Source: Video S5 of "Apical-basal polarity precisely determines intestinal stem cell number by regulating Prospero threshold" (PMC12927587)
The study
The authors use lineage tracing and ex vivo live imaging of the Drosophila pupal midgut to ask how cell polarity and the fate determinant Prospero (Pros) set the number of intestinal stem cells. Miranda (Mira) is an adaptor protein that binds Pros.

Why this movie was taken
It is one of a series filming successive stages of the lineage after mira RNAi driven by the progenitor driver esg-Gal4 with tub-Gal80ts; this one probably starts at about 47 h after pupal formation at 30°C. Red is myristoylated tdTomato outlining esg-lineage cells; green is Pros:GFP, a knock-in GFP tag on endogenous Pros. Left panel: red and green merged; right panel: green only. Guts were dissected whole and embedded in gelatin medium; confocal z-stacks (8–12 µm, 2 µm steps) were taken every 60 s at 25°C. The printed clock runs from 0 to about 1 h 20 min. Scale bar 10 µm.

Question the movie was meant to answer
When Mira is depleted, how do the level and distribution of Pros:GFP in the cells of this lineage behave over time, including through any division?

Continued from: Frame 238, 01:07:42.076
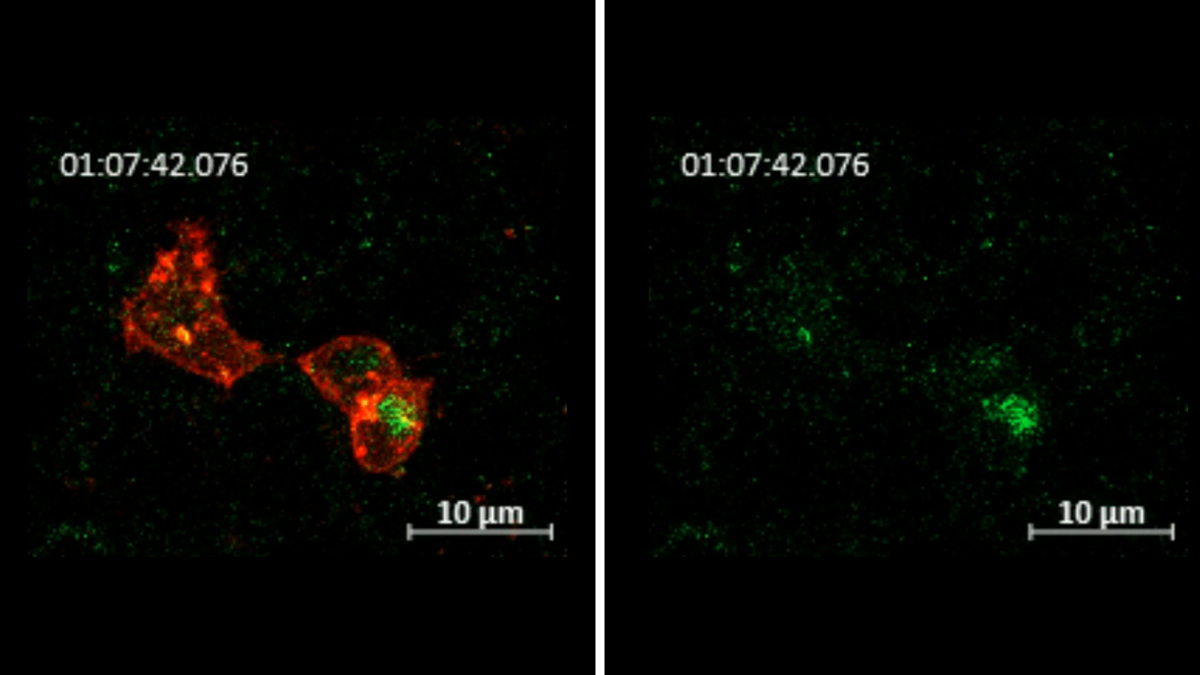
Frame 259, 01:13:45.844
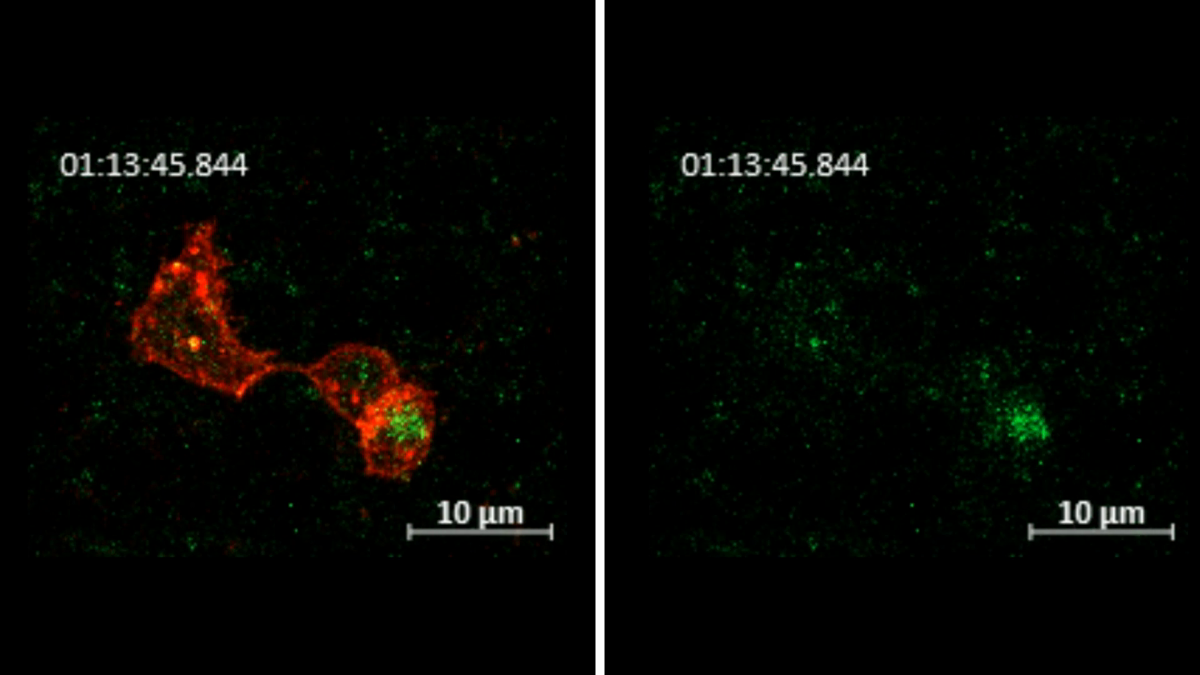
The partner and the near daughter regain a continuous membrane link by 69 to 70 min, after about five minutes in which it was hardly visible. The near daughter draws its tapered end into the strand through 71 min, and by 73 min the link is a smooth, thin arc. The gap may have been a very thin or out-of-plane stretch, or the cells may have renewed contact by protrusions; the movie cannot decide. Cytoplasmic continuity cannot be judged from a membrane marker.

The daughters keep unequal Pros about 26 min after division. The far daughter's Pros:GFP remains in one probable nucleus, its peak falling by about 15% at 71 to 73 min while the whole-cell signal hardly changes, so Pros is spreading within a flattening or enlarging nucleus, or leaving focus, more than being lost. Its sister stays faint, with no visible catch-up. Neither shows a clear rise, so any commitment-level build-up of Pros is slower than this window.

Membrane puncta become more evident in the near daughter from 70 min, consistent with resumed interphase trafficking. The partner briefly extends a fine filopodium-like process from the end away from the strand, mostly withdrawn by 73 min, and stays Pros-poor.

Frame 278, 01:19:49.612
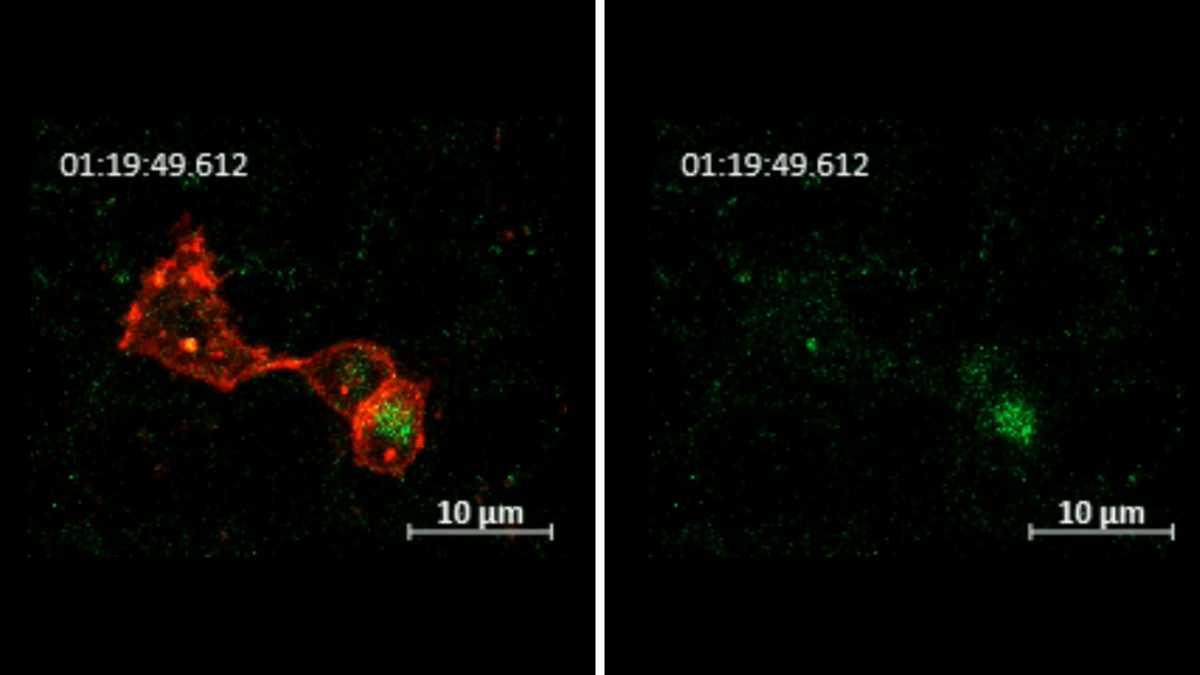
Both daughters stay in interphase, and their Pros inequality lasts to the end of the movie, about 32 min after division. The far daughter keeps one dense Pros:GFP cluster beside the sister contact, while its other end stays Pros-poor and gains a large membrane punctum by 77 min, probably an endosome. The near daughter holds a faint, nucleus-sized Pros cloud at roughly a third of its sister's nuclear level; any rise in the last three minutes is too small to separate from flicker.

The link to the partner thickens by 75 min and stays continuous, probably because the partner pushes its base back into it, supporting a living process rather than a failing remnant. The partner's end away from the strand broadens, with brief fine filopodia around 77 min. Its Pros:GFP spot sits on a bright membrane punctum, so is probably vesicular or autofluorescent.

In this one division under Mira depletion, Pros thus formed a weak but lasting one-sided cortical arc rather than a strong crescent, went mainly to the daughter on that side and re-entered both nuclei at unequal levels. Residual Mira, the cell's lineage stage and the daughters' fates remain unknown.

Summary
In published work, the pupal midgut sets its stem cell number through an asymmetric division that leaves one daughter rich in Pros; Mira can hold Pros at the mitotic cortex. Here esg-lineage cells carry mira RNAi. At 0 min a compact cell has central, probably nuclear, Pros:GFP and is joined by a membrane strand to a Pros-poor partner. The compact cell rounds at about 12–15 min with Pros still central. Pros spreads through it at 17–20 min, probably because the nuclear envelope breaks down. From 23 min to anaphase the cortex away from the strand holds about 1.4 to 3 times as much Pros as the opposite side, over a diffuse pool. The cell elongates at 44–45 min, furrows at 46–47 min and forms two similar-sized daughters by 48 min. The far daughter, formed from the enriched side, receives a little over twice as much Pros. Pros gathers centrally again by 56–59 min, strongly in the far daughter and faintly in its sister, probably by import into re-formed nuclei. That inequality lasts to 1 h 20 min. The partner stays in interphase, extending and retracting its base along the strand.

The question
The movie answers this partly. Pros:GFP is central in interphase (0–17 min), dispersed in mitosis with a weak one-sided cortical arc (23–44 min), unequally shared at division (46–48 min) and concentrated again mainly in one daughter (57 min to 1:19). The bias does not lapse in between: a Pros patch at the daughters' contact from 53 min blurs it, but away from the contact the far daughter always has about two to three times as much. No overall loss is evident. The far daughter's cluster is denser than the mother's nucleus but about half its area, with a similar summed signal, so packing into a smaller nucleus can explain the density without much synthesis. This is one noisy division, with no matched control, no measure of remaining Mira, no chromosome marker and no fate readout, so it cannot show what Mira depletion changed.

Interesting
1. Pros polarity is weak yet predicts inheritance. The arc is roughly twofold, against three- to fourfold crescents measured the same way in two other films of the study, whose genotypes I do not know. Residual Mira, another anchor or the cell's lineage stage could explain a weaker arc. I am fairly sure the arc is real, not of its cause. Film Mira and Pros together across RNAi strengths and in mira null clones, at matched stages.

2. The division axis lies within about 25–35° of the strand, and the Pros-poor daughter keeps the link to the Pros-poor partner. Another film of the study also places the Pros-rich daughter away from the sister cell. The attachment could orient the spindle or mark a cortical side, though two cells could agree by chance. Score many divisions with spindle and Par-complex markers, then cut the strand by laser.

3. The link stays through mitosis, fades almost to background at 1:04–1:08 and returns while the partner remodels it. I am fairly sure it is dynamic, but unsure whether it is a protrusion, an adhesion or a cytoplasmic bridge, or whether it truly broke. It could keep siblings in contact for signalling such as Notch. Photoactivate cytoplasmic GFP in one cell to test continuity, and image actin, E-cadherin and Delta along it.

